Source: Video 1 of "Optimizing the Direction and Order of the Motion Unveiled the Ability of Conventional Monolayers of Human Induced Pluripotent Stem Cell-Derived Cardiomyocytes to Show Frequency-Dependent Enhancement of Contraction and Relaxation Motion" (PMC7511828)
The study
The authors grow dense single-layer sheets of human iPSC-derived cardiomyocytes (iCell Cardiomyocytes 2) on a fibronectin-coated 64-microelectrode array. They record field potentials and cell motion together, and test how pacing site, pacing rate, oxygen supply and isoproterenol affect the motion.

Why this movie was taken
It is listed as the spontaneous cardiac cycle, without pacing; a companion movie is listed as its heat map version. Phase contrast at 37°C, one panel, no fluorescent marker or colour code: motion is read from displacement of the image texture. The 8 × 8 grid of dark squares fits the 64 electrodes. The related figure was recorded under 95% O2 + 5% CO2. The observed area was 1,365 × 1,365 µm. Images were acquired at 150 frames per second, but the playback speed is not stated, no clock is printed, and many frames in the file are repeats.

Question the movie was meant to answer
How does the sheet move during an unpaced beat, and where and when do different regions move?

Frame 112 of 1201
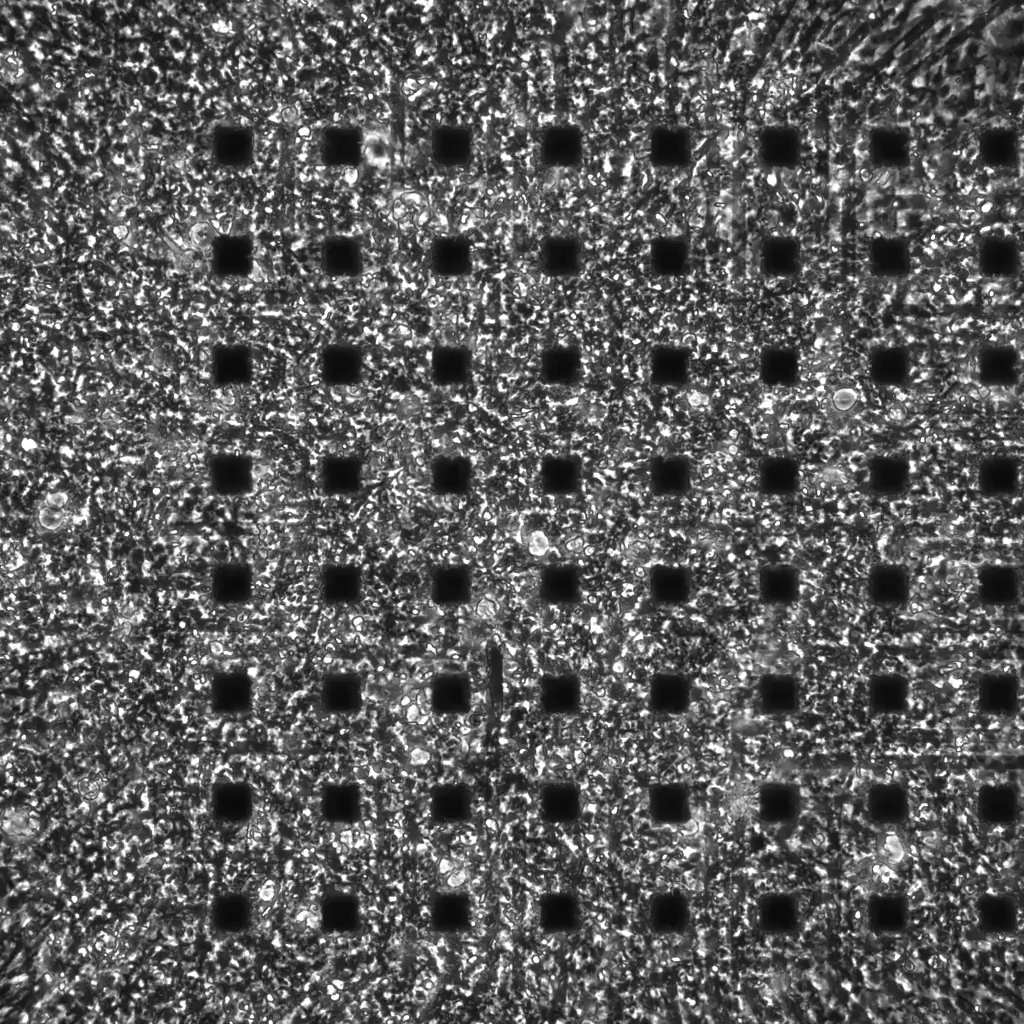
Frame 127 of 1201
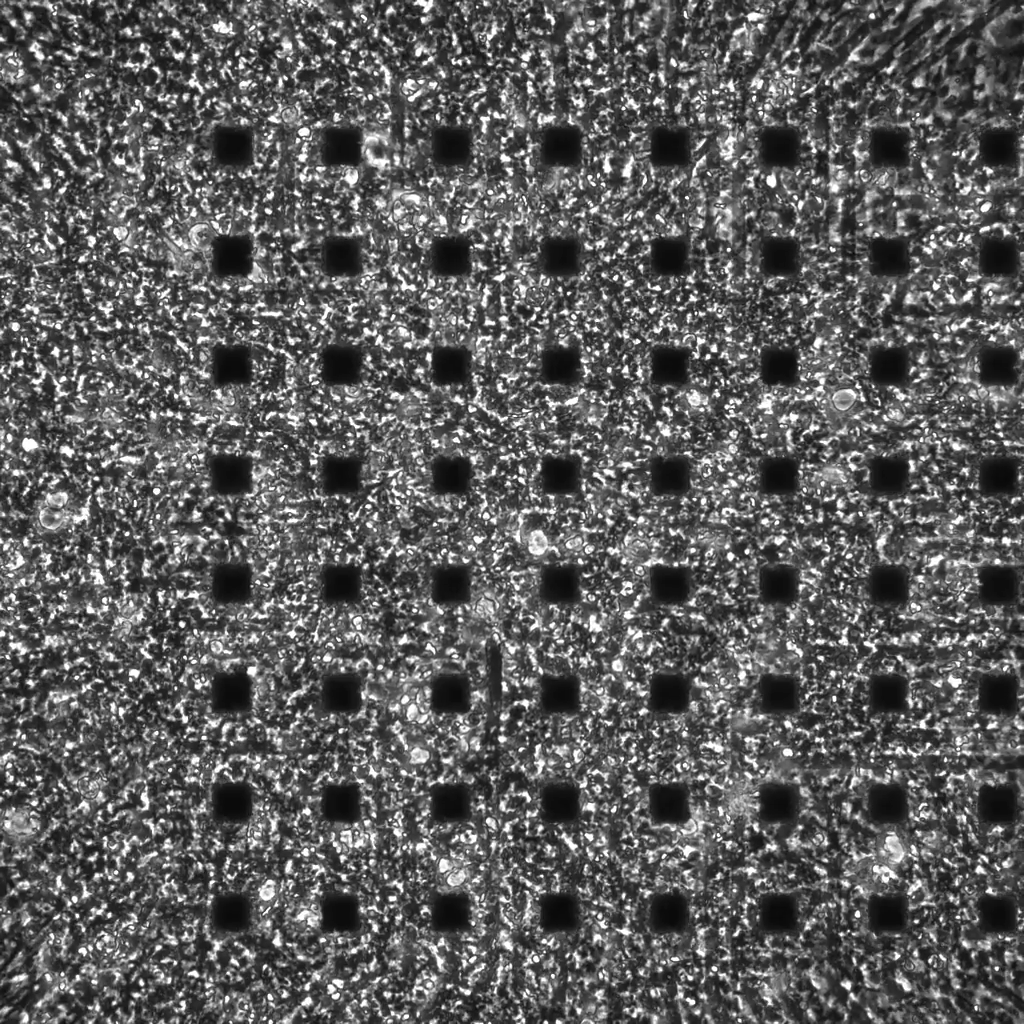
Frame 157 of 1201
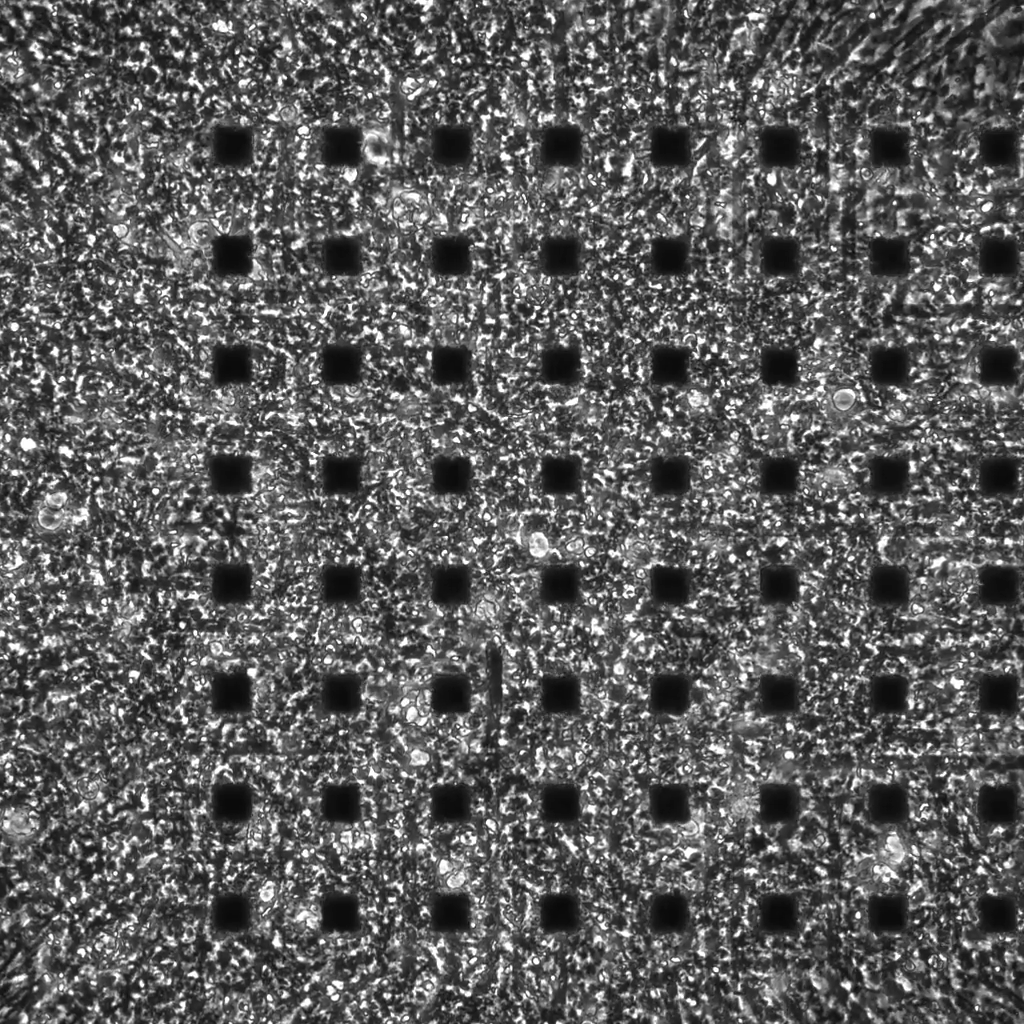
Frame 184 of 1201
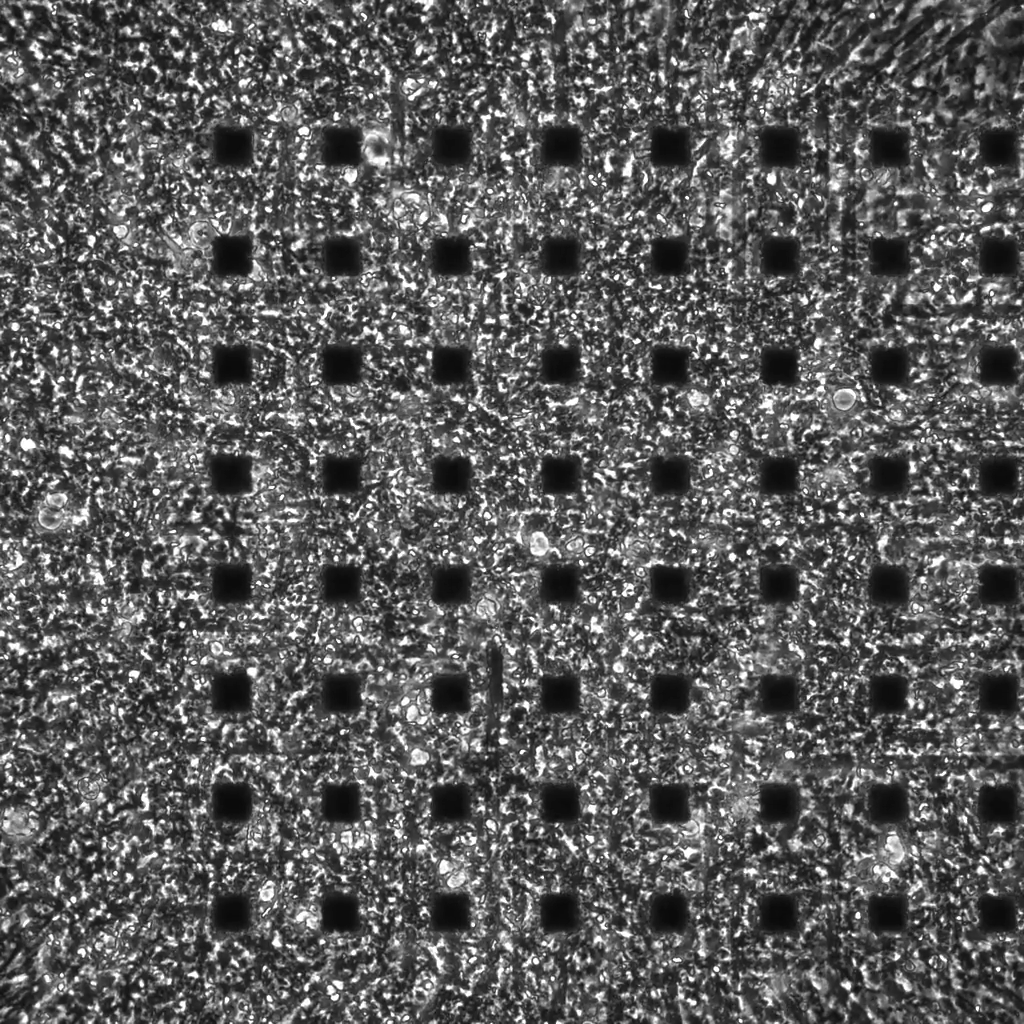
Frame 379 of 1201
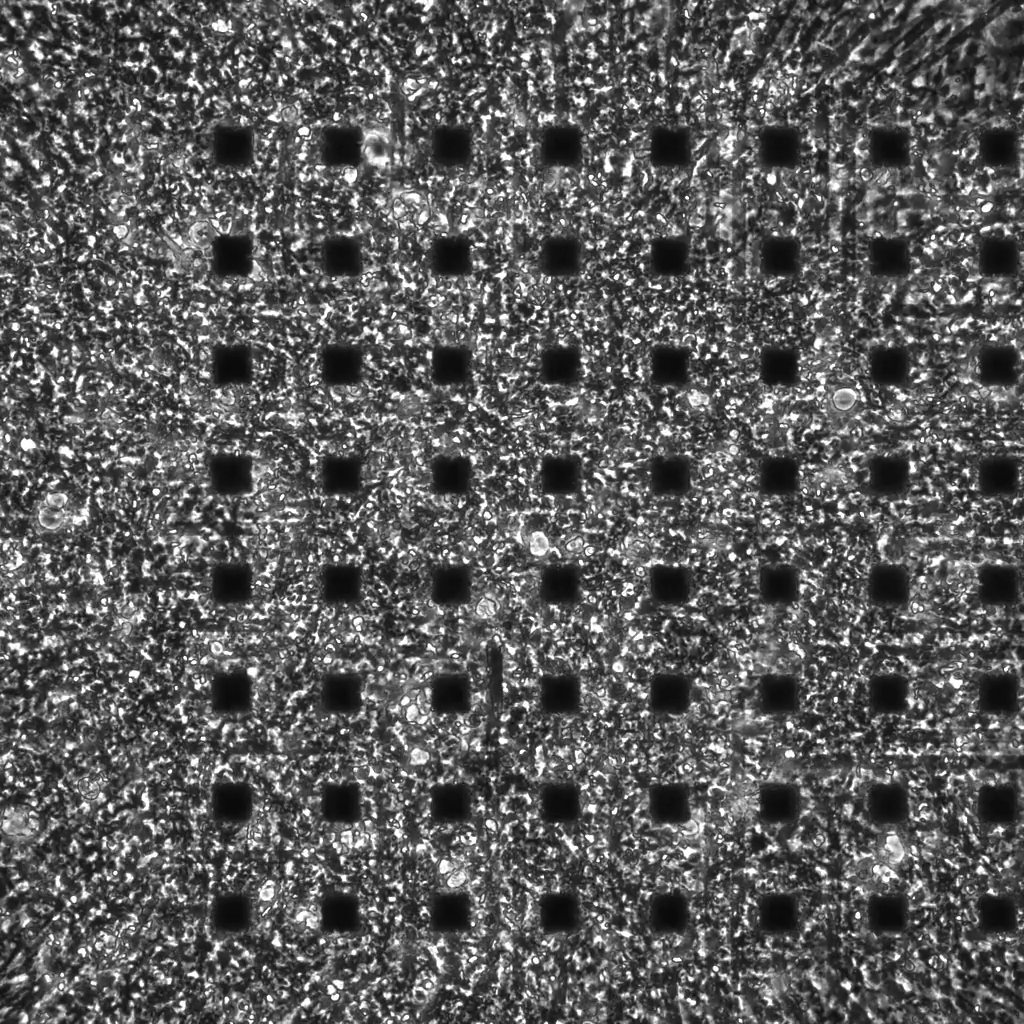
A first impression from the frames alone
One region joins late, releases early, and still moves more than most of the sheet. Frames: lower-central cells cover 40% of their stroke about eight file frames after most others, return two to three frames earlier, and move about 1.9 µm against a typical 1.4 µm, in each complete beat. Established: excitation should cross this field in milliseconds, and late-activated muscle usually relaxes late too, so late plus early release argues against a simple conduction delay. Inference: this may be a weak, soft or poorly anchored domain, held still at first by balanced pulls, then drawn in by stronger surroundings. A short calcium transient in these cells is an alternative.

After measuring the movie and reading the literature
A heart-cell patch swings late but shortens on time
In a beating sheet of human heart cells, one patch seems to join late and let go early, but it shortens at about the same time as the rest of the sheet, and roughly half of it stops being late when the sheet is paced from nearby, so the delay lies mostly in which way it is pulled.

What cannot be tested here comes first: force, stiffness and calcium were not measured, and every movie shows one sheet. The mechanism below is inference.

The displacement pattern is real. With electrodes masked, 44, 45 and 45 of 45 windows in a lower-central patch are late in the three complete spontaneous beats, by 71-84 ms at the median; 45 of 45 return earlier than the sheet's median, 36-42 of them by more than two frames; 41-42 move further than the sheet's median. The authors' heat map of a spontaneous beat shows the same patch still moving when the rest has slowed. It is not unique: 220-343 of about 935 windows elsewhere are late too, partly its own fringe.

As biology, 'late' misleads. The patch's areal shortening is on time: slightly ahead of the whole field when smoothed, 0.7-3.5 frames behind when not, against a stroke lag of 8-10 frames. The measure would have caught such a delay, since delaying the patch's trace by eight frames reads as eight, and other windows read up to 17-21. Nor is shortening weak. What is late is a change of direction, and in 45 of 45 windows release carries the tissue through rest to the other side. A visible early step the wrong way is present in only 22-29 of 45.

The pacing movies give a partial test. Paced at the Edge, the patch first goes up and is late in 41 of 45 windows (2 of 2 beats). Paced around the maximum relaxation region, it goes down at once and 19-21 of 45 are late (2 of 2 beats). Activation order therefore matters, but something fixed in place remains. Electrical spread is only a few milliseconds, so conduction alone cannot make the lag. The early return is the weakest part: under Edge pacing only 5 of 45 windows return more than two frames early.

Best reading: a balance of pulls between coupled neighbours, steered by activation order over a fixed landscape. A weak or loose patch alone fits less well. Local calcium handling, which the authors favour, may add to the fast release.

One further pattern: MRR and Edge motion fields start unlike (0.27-0.30), agree at 200 ms (0.98), and part on release (0.31-0.36), in 4 of 4 beat pairs.

The source paper plots the patch and suggests passive stretch; its Fig 4 adds only whole-field speed. PMC9299844 already establishes multiphasic tug-of-war on rigid substrates. This is a new case of a known kind; a second sheet, calcium imaging and a soft substrate would decide the rest.

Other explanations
1. Fixed weak, soft or poorly anchored patch as the sole cause (the reader's idea), about 12%. For: same place in spontaneous and Edge beats; about 45% of windows stay late under MRR pacing; all three conditions reach the same contracted shape. Against: shortening is neither weak nor clearly late, and the lateness shrinks with pacing site. Its 'balanced pulls, then drawn in' half survives.
2. Local calcium or SERCA differences (authors' view) as main cause, about 13%; plausible contributor to the fast return. No calcium data. On-time shortening argues against it for the late stroke.
3. Plain conduction delay, about 2%. Spread is a few ms; the lag is 71-84 ms.
4. Artefact, about 3%. Electrodes masked, synthetic test passed, beats agree, the authors' own heat maps show the patch. Timing error from uneven frames is 1-3 file frames: small against the lag, but comparable to the early return, which is the weakest part.

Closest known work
PMC9299844 (opened at passages) is the nearest outside paper: hiPSC-CM monolayers on rigid glass or plastic show multiphasic motion differing across the sheet despite identical action potentials; it disappears when detached or on soft gel; a 1D model has stronger cells shortening and neighbours stretched, then reversing. Same: regional mechanical interaction on a rigid base with uniform excitation. Different: small cell clusters; calcium differences as modelled source; pacing-site change not seen in the passages read.
PMC7511828 (source, opened): same sheet and patch; suggests passive stretch and regional calcium handling.
PMC4512705 and PMC13574337: not opened, abstracts only.
Left as new: displacement lateness separated from shortening in a patch several hundred µm wide, its partial dependence on pacing site, and convergence then re-divergence of the motion field. One sheet.

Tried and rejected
Frame difference as a motion measure: its second hump is a swing to the opposite side of rest, not a second contraction.
My first wording, shortening at 'the same frame 9': that was read on 3-frame sampling; interpolated and unsmoothed values differ by 0.7-3.5 frames, so it is narrowed.
Neighbours visibly pre-stretching the patch: not shown, areal strain is negative from the start.
'Pacing abolishes the lateness': rejected, 19-21 of 45 windows stay late.
Fixed weak domain as sole cause and conduction delay: see rivals.
Registration of S5/S6 to S1 was checked: mean offset 1.1-1.4 px.

